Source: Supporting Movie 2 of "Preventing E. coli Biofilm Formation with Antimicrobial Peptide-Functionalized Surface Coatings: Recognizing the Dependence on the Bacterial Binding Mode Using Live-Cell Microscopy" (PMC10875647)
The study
The authors use label-free live-cell microscopy in a microfluidic channel and automated image analysis to follow single surface-bound Escherichia coli (K12 MG1655) challenged by a small antimicrobial peptide, either dissolved in the medium or grafted to the surface.

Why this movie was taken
It belongs to the dissolved-peptide experiments. Wild-type bacteria bind to a mannose-coated glass channel floor, then LB medium with 100 µM peptide flows over them at 37 °C. The text cites the movie for the tripeptide AMC-109; the movie's own caption does not name the peptide. Single brightfield panel, 63x water-immersion objective, no fluorescent marker used. In a still from an AMC-109 experiment the paper identifies rods as bacteria and small round features as peptide nanoparticles. Playback is 250 times real speed; no clock or scale bar is visible, and the time since peptide addition is not stated.

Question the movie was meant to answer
What happens over time to the length, shape and appearance of a surface-bound bacterium exposed to the peptide?

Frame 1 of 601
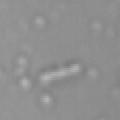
The subject is a single wild-type E. coli, a rod whose shape is held by a peptidoglycan wall between its inner and outer membranes. Known biology suggests that it grips the mannose-coated floor through FimH at the tips of its type 1 fimbriae, leaving the body free to grow. In LB at 37 °C, a healthy cell inserts new wall along its sides, lengthens at near-constant width, and divides at midcell roughly every 20 to 30 minutes.

The experiment tests whether that continues under peptide. AMC-109, the tripeptide probably used here, is cationic and amphiphilic, so it is drawn to the anionic bacterial envelope. In other work on staphylococcal lipids it self-assembles, then enters the membrane and dissolves its lateral domains without forming pores, which may disturb wall synthesis (PMC10328936); whether the same holds in E. coli is not shown there.

At this point the bacterium still has an intact, elongated rod outline and stands out clearly from the medium. Brightfield contrast comes from refractive index, so this fits a cell retaining dense cytoplasm, but it cannot prove viability. The slight kink and fainter stretch toward one end could mark an early division site, or just uneven focus. The small round bodies around it are probably peptide nanoparticles, which would mean peptide has already arrived. One frame cannot show whether the cell is growing or already arrested.

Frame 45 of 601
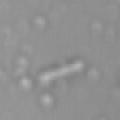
The bacterium is still growing: it adds length along a nearly unchanged width, as expected when new wall and membrane are inserted along the sides of a rod. It lengthens by about a tenth, gradually rather than in a jump. The pole facing the isolated particle advances toward it while the particle holds its place, so this is elongation rather than drift. The other pole moves little, probably because firmer adhesion there directs the extension one way.

Sustained growth implies that the cell still has turgor and enough energy for synthesis; if peptide is already present, it has not yet stopped either. The frame interval is unknown, so I cannot tell whether growth is already slowed. The body keeps most of its contrast, with no visible swelling or leakage.

The earlier kink now looks like an imaging effect, since the rod reads as straight and continuous, with no division site. Faint bodies newly visible nearby may be more peptide particles settling.

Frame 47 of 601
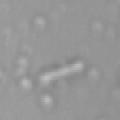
The bacterium shows no visible change over these two frames: both poles, its length and its width match the previous frame, and the body keeps its contrast against the medium. The striping at one pole and on a nearby particle is a video artefact, so it does not signal membrane damage or peptide binding.

A pause in growth cannot be inferred either. If the movie plays at a common 10 to 30 frames per second, 250-fold speed makes this interval roughly 17 to 50 seconds, in which even a healthy cell would lengthen by only about 1 to 3 percent, too little to resolve here. What the interval does argue against is abrupt lysis or a large, sudden loss of cytoplasm.

The same assumption refines my last note: growth of about a tenth by frame 45 would be slower than a 20 to 30 minute doubling predicts, possibly from early peptide stress or recovery after attachment.

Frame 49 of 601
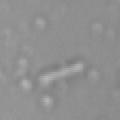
The bacterium shows no resolvable growth or injury over this short interval; its length, width and rod outline are unchanged within the blur. The cell and the surrounding particles shift slightly in the same direction and keep their spacing, so the whole view moved rather than the bacterium sliding or elongating. This shared movement also suggests that the particles are resting on the channel floor, as the cell is, rather than travelling with the flow. The bacterium therefore still holds to the surface, presumably through its mannose-binding fimbriae.

The striping now covers more of the body, but it also crosses a particle and probably comes from video encoding during the shift, so it does not indicate clumped cytoplasm or a damaged envelope. The slight dimming is shared with the background and is no evidence of leakage. A slow loss of membrane potential could still be under way, because brightfield would not reveal it.

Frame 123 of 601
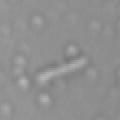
The bacterium is still growing and still undivided: it lengthens by roughly 13 percent at about constant width, so the wall still withstands turgor and synthesis has not visibly stopped. After allowing for the whole-view shift, most of the extension is again at the pole near the isolated particle.

That pole also swings sideways late in the interval and returns within about ten frames, while the other stays nearly fixed, which supports uneven adhesion. Flow probably pushed the more loosely held end, which had not lost its tether since the rod came back to nearly its earlier line.

A new particle lands beside the mobile pole early on and a second lands farther away later; both then keep their places. If these are peptide nanoparticles, peptide is arriving, yet no swelling or fading appears beside the nearer one.

At 10 to 30 playback frames per second, this interval would span about 10 to 31 minutes, and the rate so far would double the cell in roughly 45 to 140 minutes, well below a healthy rate. Peptide-weakened energy supply could explain that, but so could recovery after attachment.

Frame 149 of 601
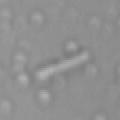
The bacterium keeps elongating, so wall synthesis and turgor have not yet failed. It gains roughly 5 to 8 percent in length at about constant width. After allowing for the upward drift shared with the particles, nearly all of that gain is again at the pole beside the particles, while the opposite pole barely moves. This fits continued insertion along the sidewall, with the cell pushing away from its better-anchored end.

The gain per frame is at least as large as over the previous interval, although blur makes the comparison rough. Progressive growth arrest is therefore not evident, and if peptide is acting, the cell is still tolerating or repairing the damage.

No lasting constriction marks a division site, and the brighter, blunter anchored pole could be tilt or video blocking rather than swelling.

The body that appears far from the cell is carried into view by the shared drift, and its dark halo already showed at the edge earlier, so it is no evidence of newly settled peptide. The particle beside the growing pole causes no visible local damage.

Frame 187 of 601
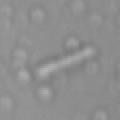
The bacterium is still building envelope faster than any peptide damage can stop it: allowing for the view shift shared with the particles, it gains roughly another 8 percent in length. The extension is gradual and again almost entirely at the freer pole, which pushes farther past the neighbouring particle while the anchored pole holds. Growth per frame is similar to or slightly slower than before, a difference too small to call arrest.

Summed from the first frame, the cell is nearly half longer yet shows no stable constriction. At 10 to 30 playback frames per second, that took some 26 to 78 minutes, when a healthy cell should have roughly doubled or divided. Slow growth alone could explain the missing division; a specific block on septum formation would be a guess.

The softer, broader growing pole probably reflects a focus change, since particles soften too, rather than swelling. Late in the interval another particle settles far from the cell, consistent with continuing peptide arrival.

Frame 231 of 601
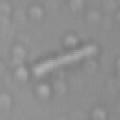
The bacterium is still lengthening, gaining roughly a tenth at about constant width. It therefore keeps enough turgor and synthetic capacity to expand its envelope, with no sign of progressive arrest.

Unlike in earlier intervals, both poles move outward relative to the stationary particles, which share the view drift. Elongation is no longer clearly one-sided, so the adhesion that held one end has probably loosened or been redistributed. The blunt, spread pole sharpens back into line with the rod, which supports the earlier focus or tilt reading over swelling. If that end flattened onto the glass, some of its apparent advance is not growth.

Partway through, a faint particle settles beside the cell and stays, consistent with peptide still arriving; the adjacent envelope shows no bulge or loss of contrast.

The cell is now about 60 percent longer than at the start, without a stable constriction. Its length at birth is unknown, so it may not yet have reached division length, and impaired septation remains unproven.

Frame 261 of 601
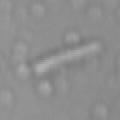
The bacterium is still elongating, but more slowly: it gains only about 4 percent in length at near-constant width. Its relative growth rate falls by about a third, from roughly 0.20 to 0.13 percent per frame. It keeps enough turgor and synthesis to extend its wall, yet something now limits that extension more than before. Peptide-weakened energy or wall supply is possible, but so is a change in nutrients or simple variation, and the movie does not separate them.

Relative to the particles, which share the view drift, the freer pole advances about twice as far as the other. Extension is again mainly at that end, though less one-sided than early on, so the looser adhesion I suggested last time is only weakly supported.

The rod is now about two-thirds longer than at the start, with a slight bend toward the brighter pole but no constriction. Uneven adhesion or tilt could explain the bend.

No new particle clearly lands, and several soften along with part of the cell, so the dimmer stretches probably reflect focus rather than lost cytoplasm.

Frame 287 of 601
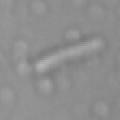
The bacterium keeps elongating at the slower pace seen last time. After allowing for the drift shared with the particles, it gains a little under 4 percent in length, against about 4 percent over a similar number of frames before. Most of that gain lies at the freer pole. The slowing is therefore sustained rather than a single low reading, but it is not an arrest. If peptide has disordered the membranes, less energy or fewer wall precursors may be reaching the growing sidewall; ordinary variation or ageing of the culture conditions could give the same reading.

The rod looks slightly broader and softer, but the particles soften with it, so this is focus rather than swelling, and nothing suggests lysis or lost turgor. It reads as a smooth, shallow arc, perhaps because surface bonds restrain parts of a lengthening body, although tilt is not excluded. The brighter patch at the freer pole is set off by striping from video encoding, so it is not evidence of a septum. No new particle clearly lands.

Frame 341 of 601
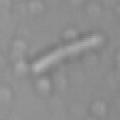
The bacterium is still elongating, and at the same reduced rate: it gains roughly 7 to 8 percent in length over about twice as many frames. Wall insertion evidently continues, perhaps on a reduced energy or precursor supply if peptide is affecting the membrane; nutrient effects are not excluded. It is now some 85 percent longer than at the start and still undivided.

Allowing for the drift shared with the particles, the freer pole again extends most. It also swings sideways late in the interval while the other end moves much less, steepening the whole rod. As in the earlier swing, growth or flow probably broke weaker fimbrial bonds there.

The cell looks slimmer and crisper by the end, but the particles sharpen too, so focus explains this better than shrinkage. Near the swinging pole a faint body becomes visible, either newly settled peptide or one brought into focus. The envelope shows no bulge, fading or stable constriction.

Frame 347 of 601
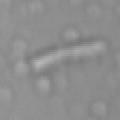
The bacterium swings back on its surface tether, reversing the turn described in the last note and going further. The more mobile pole moves steadily toward a shallower tilt while the opposite pole moves more than half as far the other way, and the particles barely shift. The rod therefore turns about a hold inside its body, nearer the less mobile end, rather than at that pole's tip. The return suggests the mobile end had not firmly re-anchored; flow or the wall's elastic recoil probably moved it as fimbrial bonds let go.

The outline is also no longer extending: by the end it is about 3 percent shorter than at frame 341. At the assumed playback rates this takes only about 50 to 150 seconds. That is beyond the measurement scatter but comes during the turn, so a change in tilt could produce it; a real loss of length would need to persist. The cell stays a continuous, slightly arched rod, and the broader, softer mobile end fits focus or tilt better than swelling.

The faint body noted near that pole is now lost, so I would no longer count it as newly settled peptide.

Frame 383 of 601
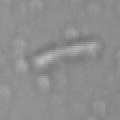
The bacterium stops growing and shrinks. Its outline falls to about 69 length units from 75 at its longest, on a scale where it began at 40, mostly by frame 351 as the formerly steadier pole draws in. Around frames 363 to 367 both poles briefly reach out to nearly full length while the body dims. The mobile pole then retracts, fast at first and slowing toward frame 383. In all the cell loses about 14 percent of its length, while the particles keep their spacing.

A growing wall does not normally retract. Loss of turgor would let a stretched wall recoil: in other work, removing turgor by osmotic shock showed E. coli walls had been stretched by about 10 percent (PMC8418109). The peptide LL-37 also halts E. coli growth and then gradually shrinks the cell, which its authors attribute to stiffened peptidoglycan (PMC6338858). Tilt is less likely, because shortening this much would lift one end by about half a cell length and blur it, yet both ends stay as clear as the particles. The brief rebound remains unexplained.

The cell also becomes brighter by about a fifth, partly with sharper particles, and unevenly: two bright stretches flank a dimmer one. That fits cytoplasm concentrating as water leaves, and argues against lysis.

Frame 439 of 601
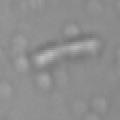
The bacterium has now stopped growing: after a last slight settling it keeps the shortened length described in the last note, and neither pole advances once the drift shared with the particles is allowed for. At 10 to 30 playback frames per second this lasts about 8 to 23 minutes, and even its earlier slow rate over a similar number of frames added some 7 percent. The absence of regrowth makes injury more likely than tilt, since a tilted cell should still lengthen.

The cell stays about a fifth brighter than before it shrank, although the particles have softened back to their earlier level. The extra contrast therefore belongs to the cell and fits a denser cytoplasm in a smaller volume, not leakage of bulk contents. Probably peptide has disturbed the inner membrane enough to lower turgor and starve wall synthesis, though AMC-109 did not form pores in model membranes (PMC10328936). Brightfield cannot show whether the cell is dead or merely arrested.

The fainter stretch off midcell persists between two bright ones but does not pinch in, so it is not clearly a septum; separated dense regions of cytoplasm would be a guess. A faint particle settles away from the cell early in the interval and stays, consistent with continued peptide arrival.

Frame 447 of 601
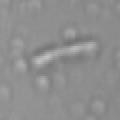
The bacterium shows no resolvable growth or new injury over this short interval, so its arrest appears to persist. Allowing for the shift shared with the particles, one pole reaches outward by about 1 percent of cell length, which is within the blur. At the assumed playback rates only about 1 to 3 minutes pass, too little for the cell's earlier slow growth to show, so this adds little to the case for arrest.

The rod looks slimmer and crisper in one step early on, but the particles sharpen with it, so refocusing explains this better than loss of turgor or cytoplasm. The stretch off midcell stays dimmer than its flanks even in this sharper view, so it is not simply blur, but the outline remains unbroken and unpinched, which still argues against a septum. The wall still holds a shallow-arched rod with good contrast. That excludes gross lysis, but a leaky, depolarised inner membrane could look the same in brightfield.

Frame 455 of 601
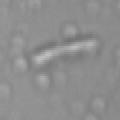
The bacterium remains arrested as far as can be resolved. Allowing for the drift it shares with the particles, neither pole advances or retracts and its width is unchanged. At the assumed playback rates only about 1 to 3 minutes pass, so the useful evidence is cumulative: no clear regrowth since frame 383, some 10 to 30 minutes. That fits a cell whose energy supply or turgor no longer drives wall expansion, probably through peptide damage to the inner membrane, although a dormant cell would look the same.

The rod also keeps its tilt and shallow arch, with no renewed pivoting, so its surface bonds are holding. Its contrast persists, which argues against a sudden loss of dense cytoplasm but not against a slow leak of ions. The slightly fainter stretch off midcell stays continuous with the body and does not narrow into a septum.

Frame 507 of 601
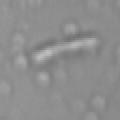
The bacterium stays arrested, and this interval is long enough to count: at 10 to 30 playback frames per second it covers about 7 to 22 minutes. Over a similar number of frames before the arrest, even the slowed cell added some 5 to 8 percent. Now both poles keep their distances from the neighbouring particles once their common drift is allowed for.

With no regrowth since frame 383, roughly 17 to 52 minutes, a brief pause or a tilted cell becomes less likely. A lasting loss of the energy or turgor that drives wall expansion fits better, probably through peptide damage to the inner membrane, though dormancy is not excluded.

The rod keeps its width, arch and most of its contrast. The wall evidently needs no ongoing growth to hold this shape, and most dense cytoplasm appears to be retained, so any leak is probably of ions and small molecules rather than bulk contents. Its surface hold also persists, as expected if fimbrial bonds need no metabolism.

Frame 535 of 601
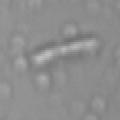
The bacterium stays arrested. Both poles keep their distances from the neighbouring particles once the shared drift is allowed for, and its width and shallow arch are unchanged. At the assumed playback rates this interval is about 4 to 12 minutes, in which the cell's slowed pre-arrest growth would add only some 3 to 4 percent. The stronger evidence is cumulative: since frame 383 that rate should have added roughly 14 to 22 percent, yet no net lengthening is visible. This favours a sustained failure of envelope synthesis or its energy supply, probably from membrane damage by peptide, over a brief pause.

The cell keeps its contrast, so bulk cytoplasm still appears to be retained. At the very end a small round bright spot with a dark rim appears on the rod near midcell, in a single step and with nothing else on the cell changing. That is how particles on the floor look when they arrive, so a peptide particle has probably settled onto the cell; sudden condensation of cytoplasm or a septum would be less likely to look like this. One frame amid video striping cannot exclude an encoding change. Whether the cell could recover cannot be judged without peptide washout.

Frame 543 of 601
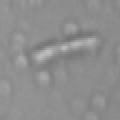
The bacterium remains arrested, with no new change in length or shape: both poles move only with the surrounding particles, and the shallow arch and width persist. At the assumed playback rates about 1 to 3 minutes pass, too little to test regrowth, but the steady pose shows that its surface hold has not loosened.

The small bright spot near midcell persists through the interval and moves with the rod, so it was not a passing flicker. It keeps the compact shape and dark rim with which it arrived, and it neither spreads nor grows. A peptide particle held on the cell body therefore remains the best reading: a cationic aggregate would be expected to stick to an anionic envelope. Because it came long after growth ceased, it cannot be the cause of the arrest. Local condensation of cytoplasm is not excluded, since brightfield cannot tell a particle on the cell from dense material inside it. The outline does not pinch in there, which argues against a septum, and the cell's overall contrast still argues against lysis.

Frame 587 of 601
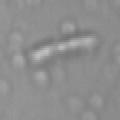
The bacterium stays arrested: its poles, like the rest of the rod, move only with the drift shared by the particles, and it keeps its length, width and shallow arch. At 10 to 30 playback frames per second this interval is about 6 to 18 minutes, in which even the slowed pre-arrest growth should have added some 4 to 6 percent. With no net lengthening since frame 383, roughly 28 to 85 minutes, a sustained loss of the energy, synthesis or turgor behind wall expansion remains the best reading, probably through peptide damage to the inner membrane. Dormancy is still possible.

The bright midcell spot persists and travels with the rod, as expected of a peptide particle stuck to the cell body. Its steady size and place show no spreading into the envelope and no local bulge, although any molecules it releases would be invisible here. The outline does not pinch into a septum, and the retained contrast still argues against lysis.

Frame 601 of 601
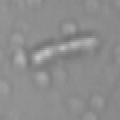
The bacterium ends the movie arrested but not lysed. Its poles and width do not change beyond the drift shared with the particles, and the shallow arch holds. This interval is only about 2 to 6 minutes at the assumed playback rates, but it extends the time without net growth since frame 383 to roughly 30 to 91 minutes.

A particle near one pole brightens and lengthens in one early step and then stays that way. Another peptide particle probably settled against it. The nearby envelope shows no bulge or fading, so any peptide effect there is not visible.

Over the whole movie, the cell elongated without a clear division, slowed, lost about 14 percent of its length while brightening, then stopped. That sequence fits membrane or envelope damage that drains turgor and synthesis while the wall and most cytoplasm stay in place. Without a peptide-free control, membrane dye or washout, neither the cause nor death is proven. The midcell spot is most simply a particle that settled on the cell after it had already stopped growing.

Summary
A wall-bound rod such as *E. coli* lengthens by inserting wall and membrane, powered by metabolism and stretched by turgor. AMC-109, the peptide probably used here, is expected to disturb the membranes that support both; in staphylococcal model membranes it dissolves lateral domains without forming pores (PMC10328936). If playback is 10 to 30 frames per second, the movie covers about 83 to 250 minutes.

The bacterium first elongates at near-constant width, becoming about a third longer by frame 149 and about 85 percent longer by frame 341 (47 to 142 minutes). Its relative growth rate falls by about a third from around frame 225. It does not visibly divide and pivots on its surface hold. Between about frames 343 and 389 its outline shortens by roughly 14 percent, with one brief rebound near frame 365, and its body brightens. It then shows no net growth through frame 601, some 30 to 91 minutes. Stationary particles, probably peptide, accumulate nearby, and one probably settles on the cell itself at frame 535.

Envelope damage that drains turgor and synthesis while the wall and most cytoplasm remain would fit, but the movie does not show that mechanism.

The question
The movie answers it partly. Length is clearest: the bacterium grows slowly (frames 1, 149, 341), slows, shrinks (343 to 389), then stays about 60 percent longer than at the start (455, 601). Shape changes little: it remains a rod, becomes shallowly arched, and shows no swelling, burst or clear septum. Appearance changes as it shrinks: the body becomes about a fifth brighter than before while the particles do not stay brighter, and two bright stretches flank a dimmer one. A small bright midcell spot appears in one step at frame 535 and looks like a landed particle rather than a change inside the cell. Focus and video artefacts still limit interpretation. One cell, with no untreated control, viability marker or known time of peptide addition, cannot show that peptide caused the arrest or killed it.

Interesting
1. *The cell shrinks and brightens just before lasting arrest.* The stretched wall may recoil as turgor is lost, concentrating the cytoplasm. In other work, turgor stretched *E. coli* walls by about 10 percent (PMC8418109); the drop here means the cell had been about 16 percent longer than its final length, so turgor loss alone may not suffice. Weakening of the outer membrane or stiffening of peptidoglycan, proposed for LL-37 (PMC6338858), could add to it. Confidence is high that the outline shortens and moderate that volume falls, because tilt is unlikely but the brief rebound is unexplained. Test with a membrane-potential dye, propidium iodide and focal stacks, comparing the recoil with hyperosmotic shock.

2. *Extension is mostly one-sided.* Relative to fixed particles, one pole advances about eight times farther than the other up to frame 187 and about twice as far from then to frame 341. In other work, *E. coli* adheres more strongly at the old pole (PMC5856753), so adhesion may steer the growing body. Confidence is high for the asymmetry and low for the cause. Test with labelled fimbriae, known pole age, a *fimH* mutant on a nonspecific adhesive surface, and reversed flow.

3. *Growth slows well before the cell shrinks.* The relative rate drops from about 0.20 to 0.13 percent per frame near frame 225, over 100 frames before shortening begins. This could be early envelope stress that later tips into failure, or an unrelated change in conditions. Confidence is moderate for the slowing and low for the link. Test by timing peptide addition, tracking many treated and untreated cells, and labelling new wall synthesis.

